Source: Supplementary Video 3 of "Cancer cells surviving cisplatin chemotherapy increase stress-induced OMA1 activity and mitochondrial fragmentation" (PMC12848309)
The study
The authors treat the human prostate cancer line PC3 with cisplatin (6 µM, 72 h), remove the drug, culture the surviving cells for 10 days in fresh medium, and compare their mitochondria with those of untreated PC3 cells. Earlier work had reported that such survivors stop proliferating and become much larger.

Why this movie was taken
It is one of four live recordings used to follow fission (one mitochondrion dividing) and fusion (mitochondria joining) in untreated and surviving cells. The caption does not say which condition this is; the file order and the large cell filling the field suggest a survivor 10 days after drug removal, but this is unsure. Mitochondria are stained with MitoTracker Green, shown in grey. Single-plane Airyscan confocal images, one panel, one frame every 30 s; the printed clock (min:s) runs from 00:00 to 14:30. Scale bar 10 µm.

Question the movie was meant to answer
How do the mitochondria in this cell move and change shape over about 15 min, and how often do they divide or join?

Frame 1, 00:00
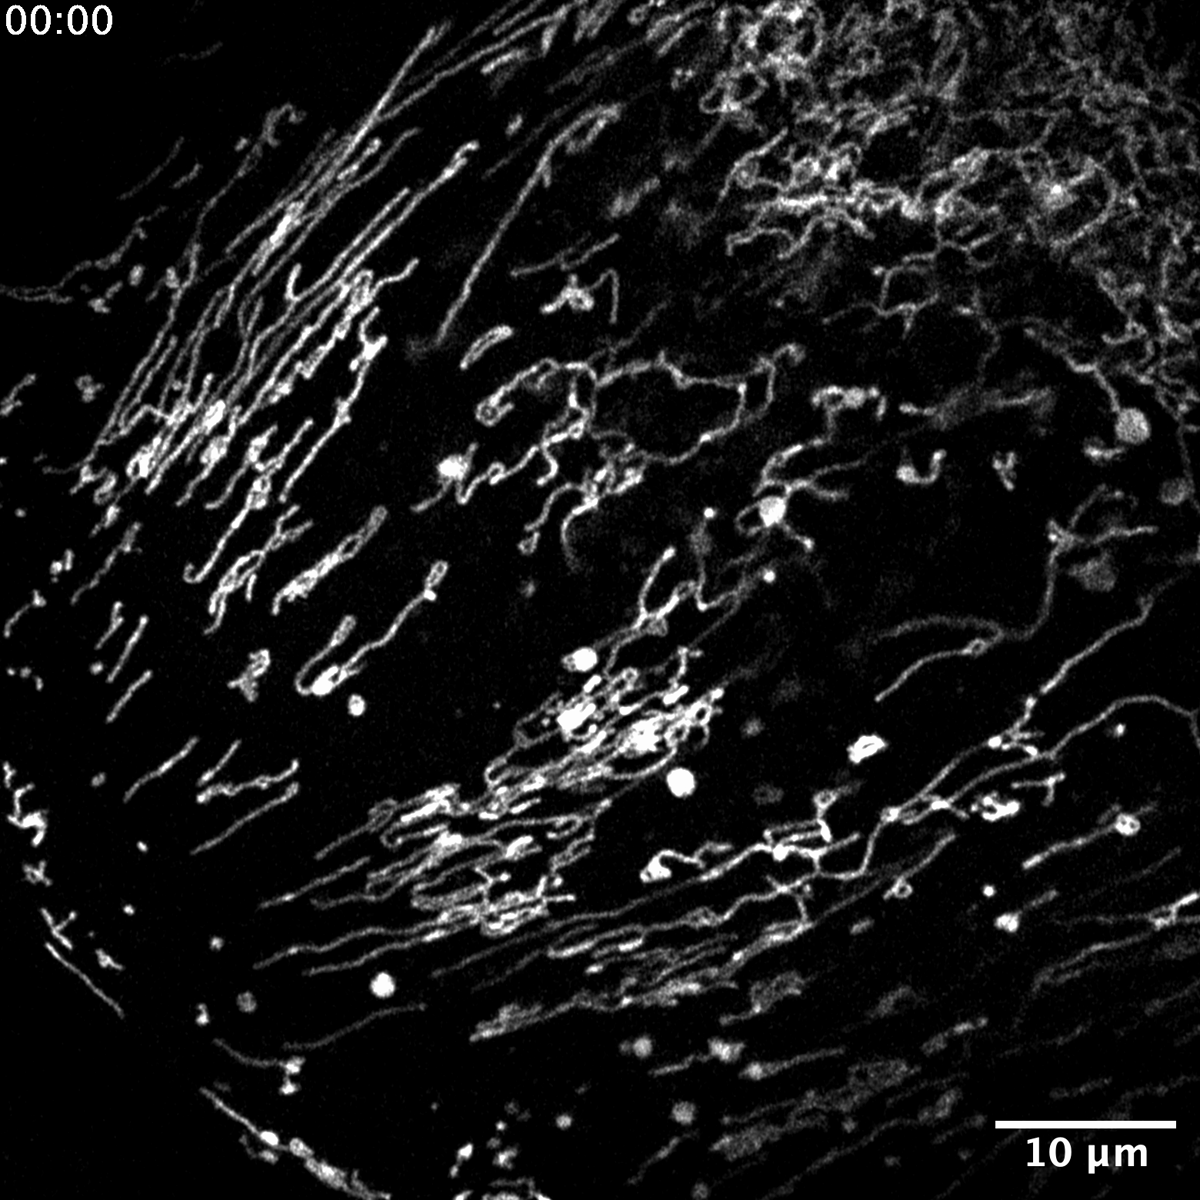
This cell keeps its mitochondria as a mostly tubular, branched population spread through a very large cytoplasm. The field is about 65 µm wide and the cell runs beyond it, whereas two of the study's other recordings show several whole cells in a field of the same size, with mitochondrial networks only about 20–30 µm across. So this is probably a cisplatin survivor. In mammalian cells generally, mitofusins and OPA1 join the outer and inner membranes, DRP1 constricts and cuts tubules, often where ER wraps them, and motors carry mitochondria along microtubules. Fusion mixes contents; fission makes pieces that can be moved or cleared. The time-lapse asks how often this cell uses each.

At the start, the mitochondria differ by region. A dense mesh, probably near the nucleus, gives way to long tubules in parallel bundles, presumably along microtubules, while short rods and dots lie near the cell margin. Closer in, a crowded cluster contains hairpins, loops and apparent branches, so the network is not broadly fragmented. Round, bright bodies up to about 2 µm wide sit among the tubules; they could be swollen mitochondria or mitochondrial material in lysosomes, and MitoTracker Green alone cannot decide. Nor does its brightness give a reliable reading of membrane potential. One still frame shows no rates, and in a single plane crossing tubules can pass for joined ones.

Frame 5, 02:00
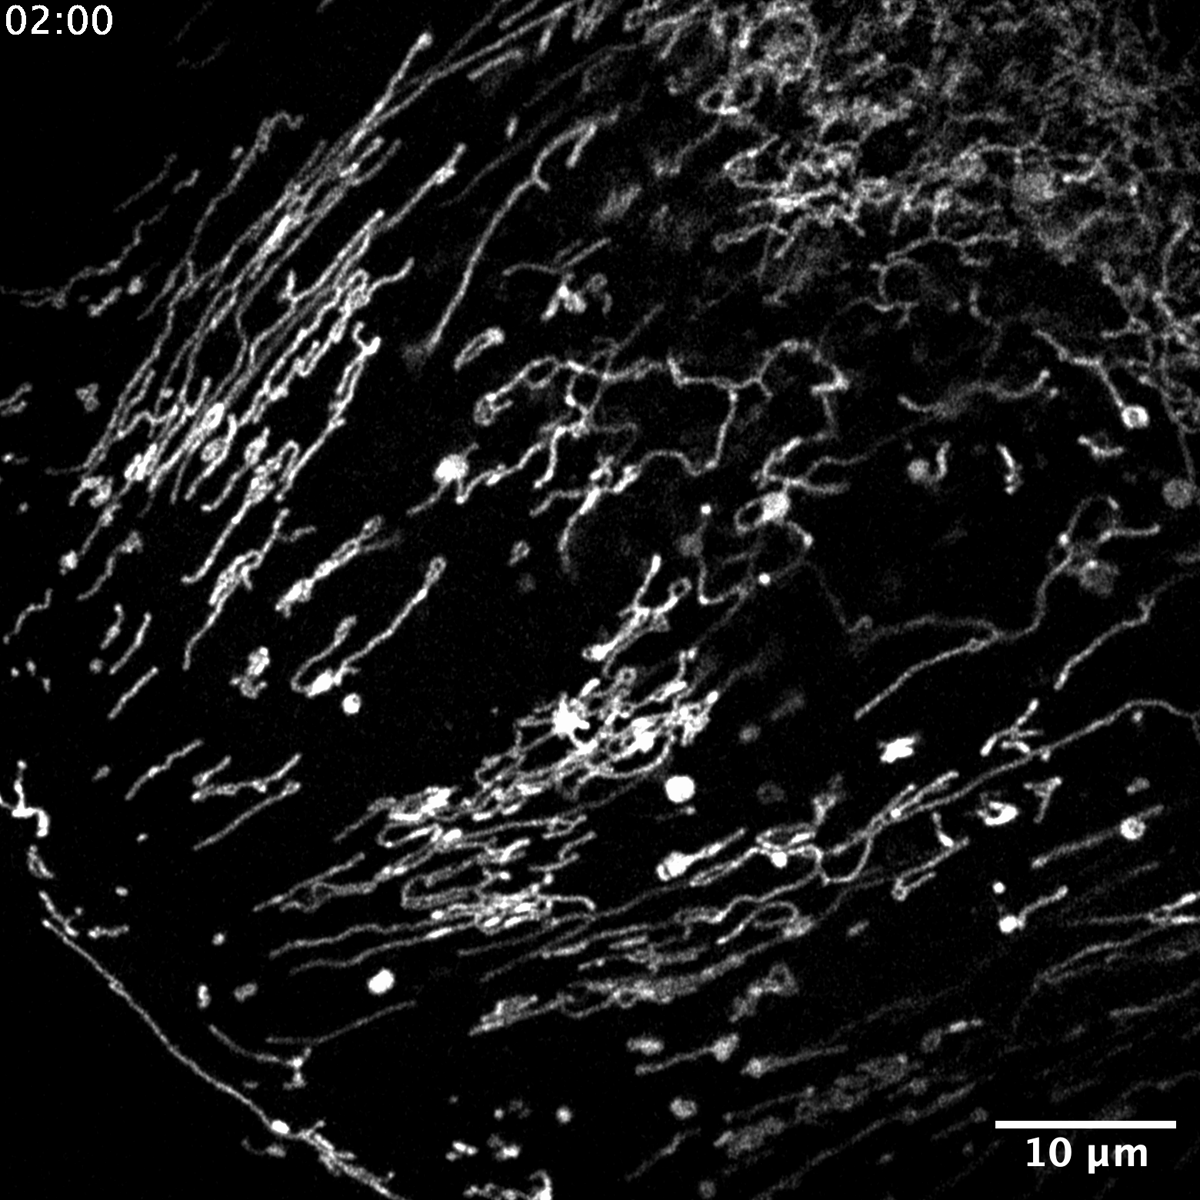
The network remodels locally while its overall layout holds: the upper parallel bundle barely moves, probably because microtubules and contacts with other organelles keep it aligned. At the cell margin, a tubule tip grows along the edge toward a separate piece, narrowing a gap of about 6 µm at 00:00 to 1.5 µm at 01:00, just under 0.1 µm/s. The two meet at 01:30 and form one thin, continuous tubule by 02:00, at least 15 µm long. Motor pulling followed by end-to-end fusion would explain this, though a tubule entering the focal plane could look similar. An arm of the large looped network bends and slides over the same two minutes, but its link to the neighbouring fragment is there from the start.

Division probably occurs too: on the inner side, a tubule that reached a branched mitochondrion at 00:00 has parted from it by 01:00, and the gap is about 2 µm at 02:00 with both ends in view. These remain candidates, because no stain tests for content mixing or marks DRP1.

Above the crowded cluster, one round body gives way between 01:00 and 01:30 to a club-ended rod beside a tubule. That favours a mitochondrion reshaping or joining for this body, not for all of them.

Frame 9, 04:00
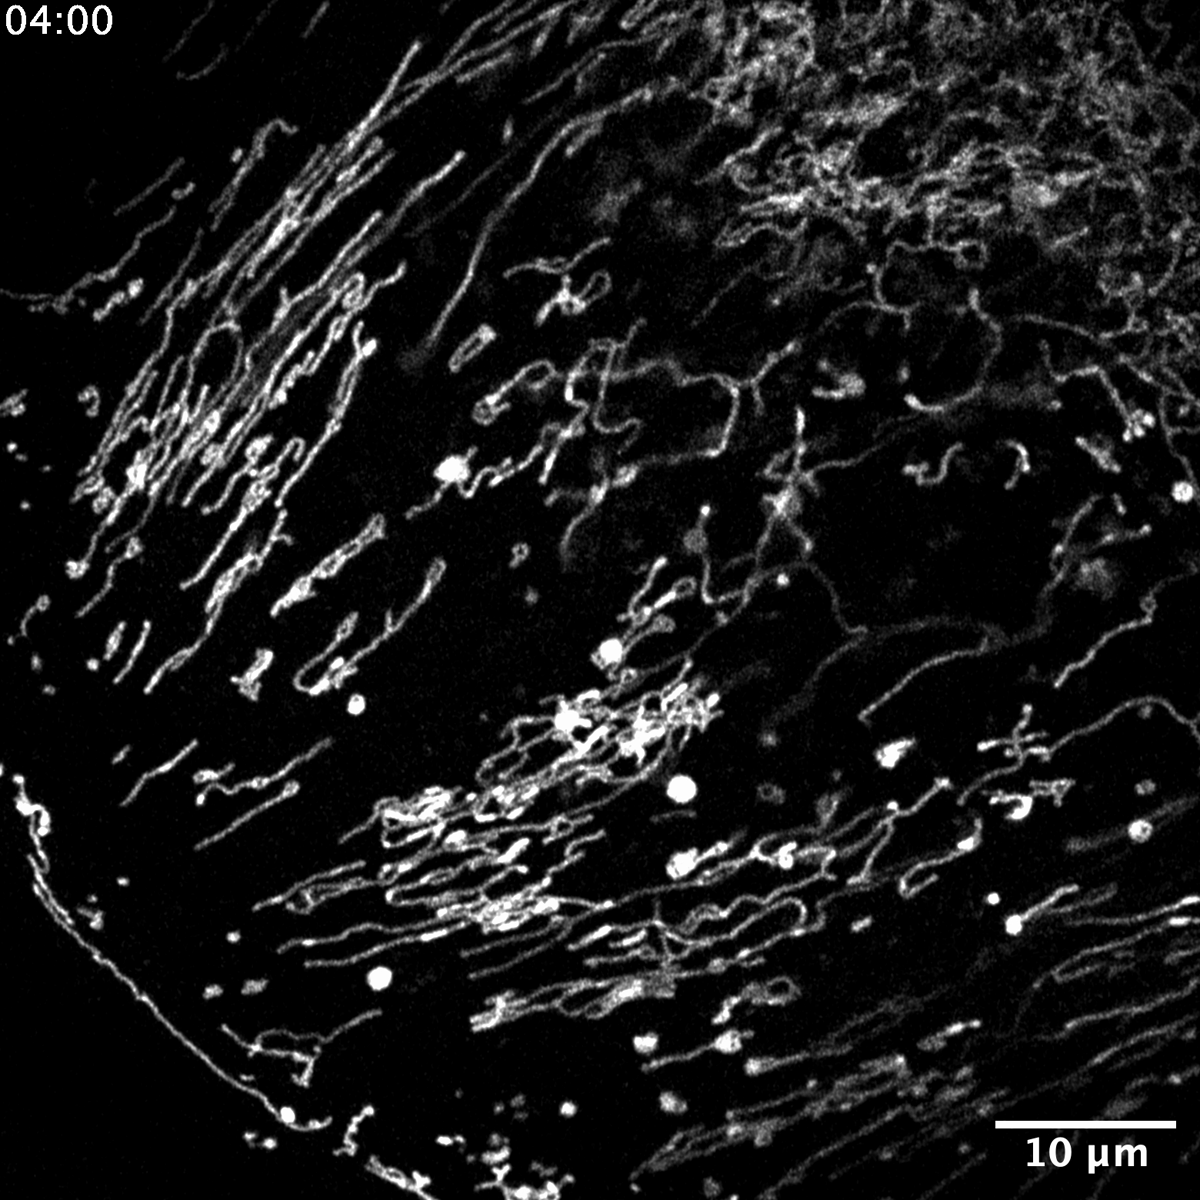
The network now shows both division and motor-like pulling within single 30 s steps, while the upper bundle stays in place. On the inner side, the long tubule that passes the branched mitochondrion breaks between 02:00 and 02:30; its new end is still free at 04:00, the best fission candidate so far, although tubules overlap there.

In the open cytoplasm, a bend in a faint tubule sprouts a branch about 3 µm long at 03:00 and 5 µm at 03:30, just under 0.1 µm/s. That steady advance fits kinesin pulling a thin tubule along a microtubule, a known way to make new branches (KIF5B-driven tubulation, PMC7478960). By 04:00 it spans about 7 µm, but its blurred outer part runs into an out-of-focus body already present at 02:00, so the last growth is uncertain.

Round bodies form as well as vanish. Above the crowded cluster, the club-ended mitochondrion that was round until 01:00 swells again in the same place by 03:00–03:30, and near the dense mesh a body beside a hook gives way to a wavy tubule between 03:30 and 04:00. This strengthens the case that some bodies are reversible mitochondrial swellings.

At the margin, the edge tubule parts from the pieces at one end between 03:00 and 03:30, while it appears joined to pieces at the other.

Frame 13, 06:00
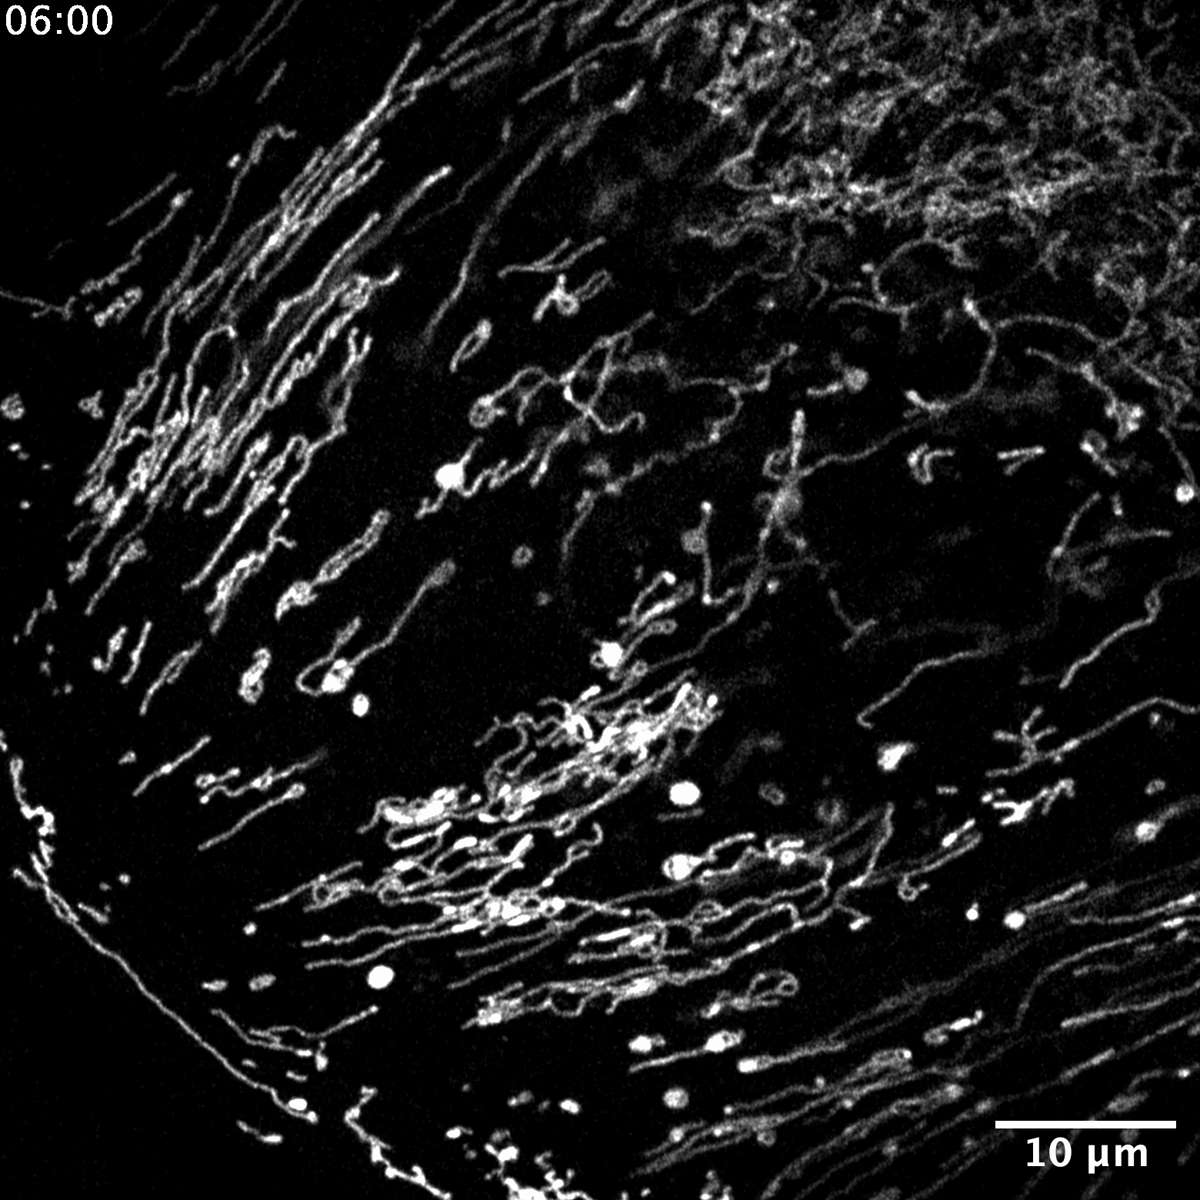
The mitochondria keep cycling between tubular and rounded shapes, while the upper bundle holds and few lasting joins or breaks appear. In the crowded cluster, a bright knot becomes a smooth round body by 04:30, then opens between 05:00 and 06:00 into short bent rods. Near the dense mesh, the hooked mitochondrion that had opened at 04:00 is rounded again at 04:30 and is an open loop by 05:00. Transient swelling or tight coiling could explain such quick reversals; both are easier to undo than degradation. Other bodies, including one just below the cluster, stay compact throughout, so they may be a different, stable state or lysosomal.

The branch credited to kinesin pulling did not last: it shortens from about 4 µm at 04:30 to 3 µm at 05:00 and to a stub from 05:30. The stub stays sharp as it shortens, which favours retraction over loss of focus, and thin motor-drawn tubules are known to extend and retract (PMC7478960). Part of its parent tubule dims, probably by leaving the focal plane.

At the margin, neighbouring pieces form one winding tubule at 06:00, a fusion candidate, yet it remains separate from the long edge tubule.

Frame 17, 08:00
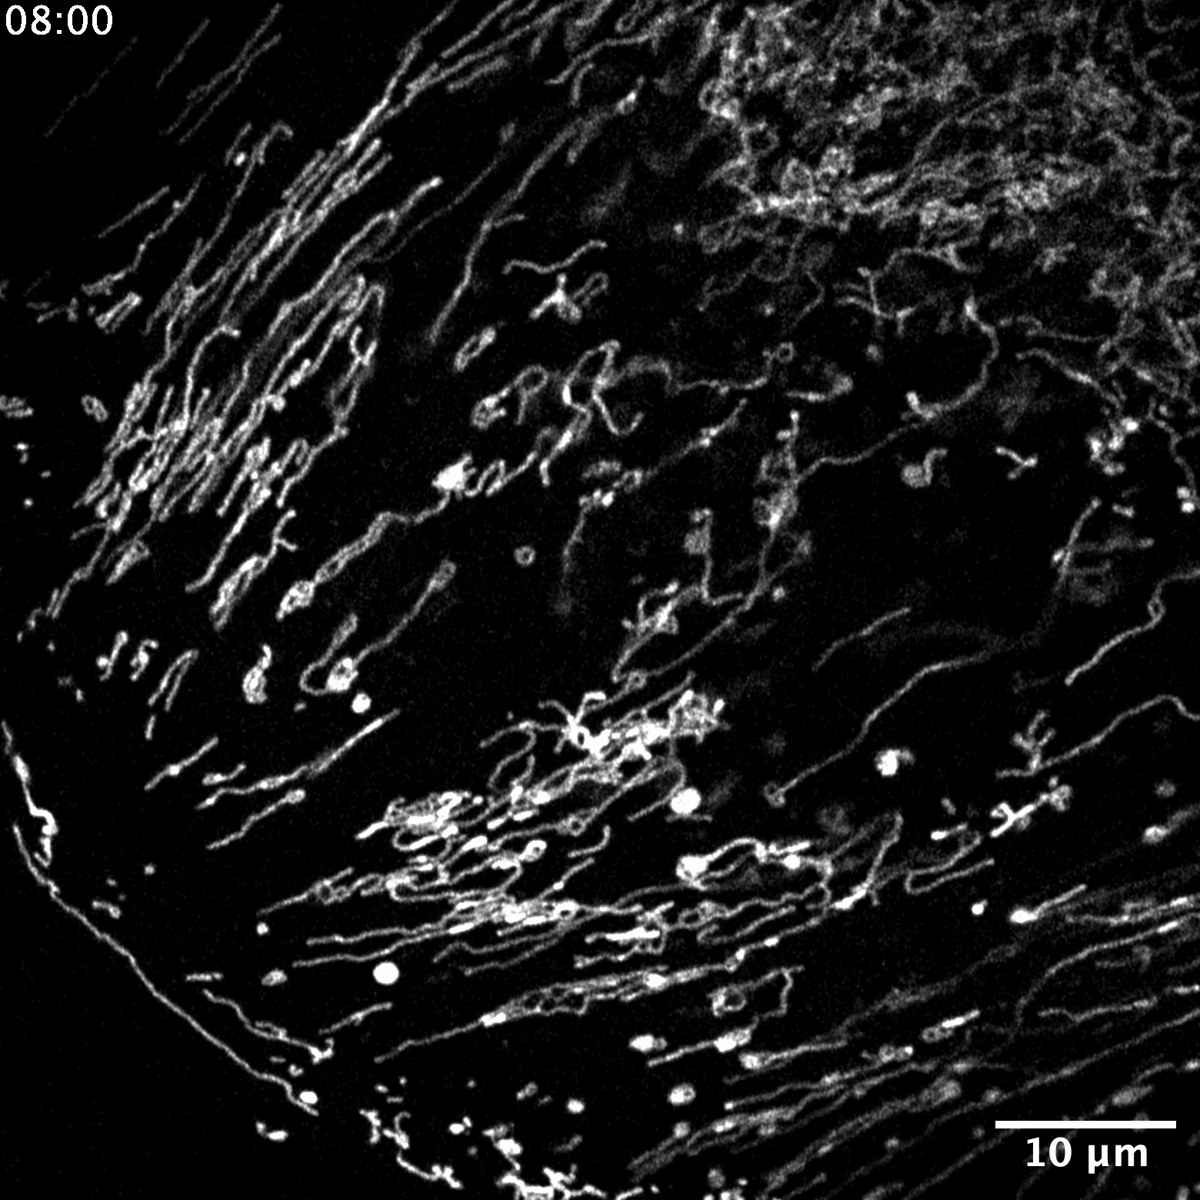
The cell is now carrying mitochondria over long distances and drawing out tubule tips, mostly toward the margin. The round body above the crowded cluster is gone by 06:30, and a bright rod about 6.5 µm long lies just outward of its place, its inner end within about 1 µm, so the body was probably pulled out into this rod within 30 s. The rod shortens around a bulge at 07:00, then shifts about 6 µm toward the margin by 07:30, roughly 0.2 µm/s, and nearly 5 µm more by 08:00, when it lines up with a stationary piece as one tubule, a fusion candidate. This run with a pause suggests kinesin transport along a microtubule, although identity across 30 s gaps is inferred.

Anchored mitochondria also extend. A tip at the outer end of the lower bundle advances about 4 µm in the first minute, then slows; another in the open cytoplasm gains about 6 µm between 06:00 and 08:00 and reaches a small ring-shaped body. From 07:00 a thin tubule leaves the crowded cluster, touches the compact body below it, then bends and by 08:00 runs about 3 µm past it. Transport thus brings partners into contact, but merging remains unproven. At the margin, the winding tubule seen at 06:00 has come apart by 06:30 and lies in several pieces by 08:00, so its join was brief or mere contact. The upper bundle again stays put.

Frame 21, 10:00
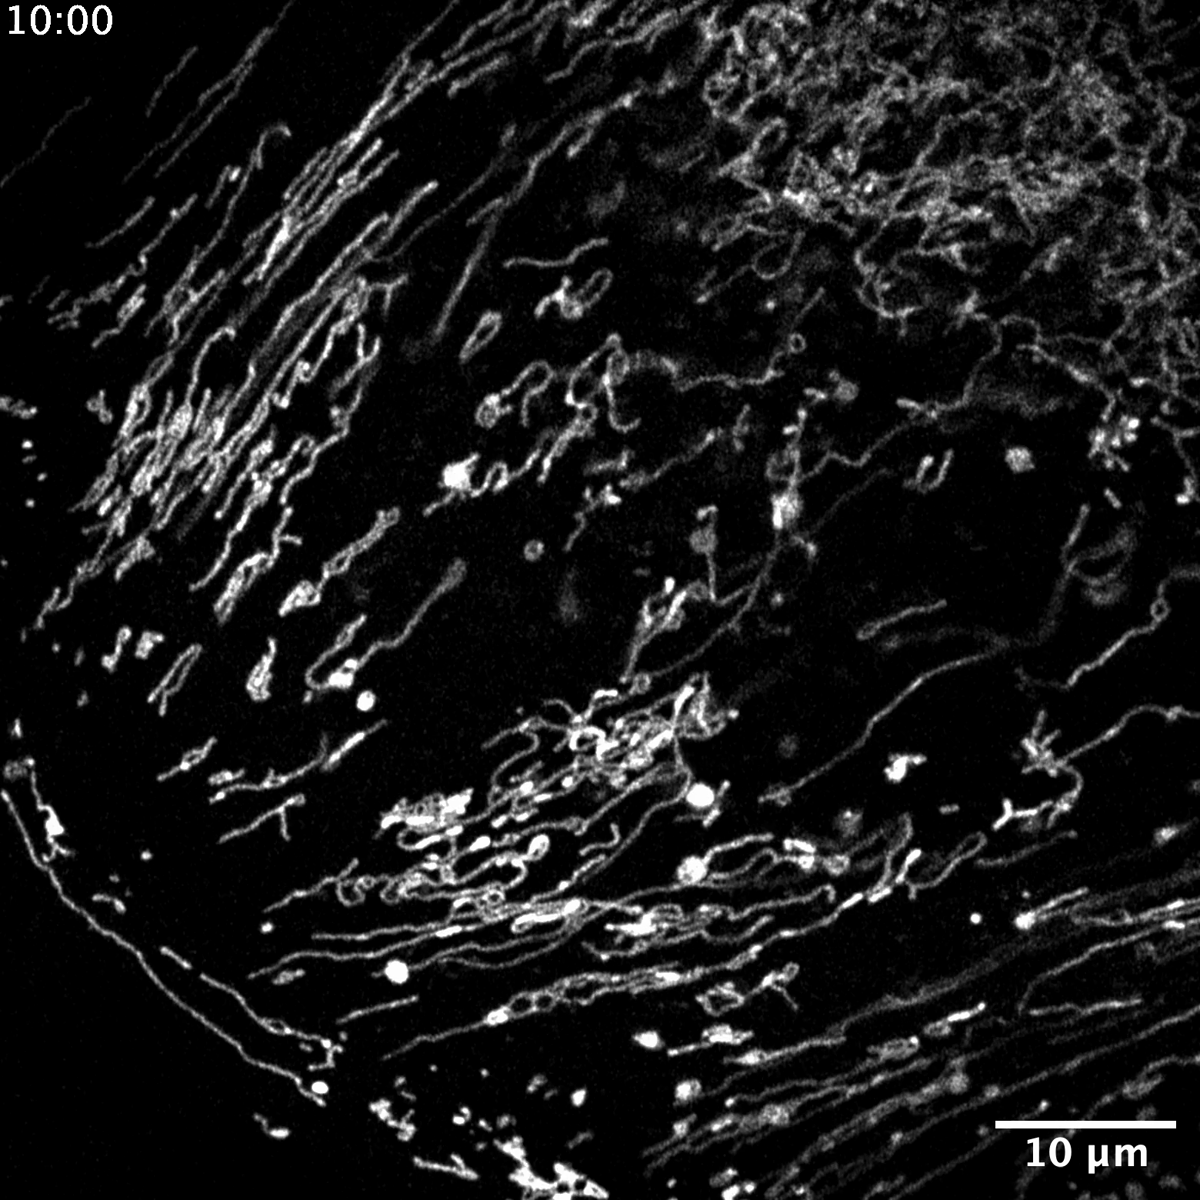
Single mitochondria keep changing shape independently: near the dense mesh, a short branched mitochondrion rounds up by 09:00, while its neighbour, partly rounded at 08:00, opens into a horseshoe by 10:00. Opposite changes side by side argue for local control rather than a cell-wide swelling response, and this neighbour has now rounded and reopened repeatedly.

In the open cytoplasm, the free arm of the bulb-ended tubule and its bright partner are apart at 08:30, touching at 09:00 and about 1 µm apart at 10:00, which looks more like brief contact than division. Toward the inner side, a looped knot at the end of a bright Y-shaped mitochondrion puts out a thin tip by 09:30; by 10:00 it bridges about 3 µm to the branched mitochondrion and its long tubule, a fusion candidate lacking follow-up.

What is probably one loose bright rod shifts about 3 µm outward between 08:30 and 09:00, in line with the earlier kinesin-like runs. The tubule that left the crowded cluster keeps growing past the compact body, at about 0.05 µm/s, so the body lies beside it rather than at its end; this contact says nothing about whether the body is lysosomal. The upper bundle holds, while tubules in the lower bundle slide relative to one another.

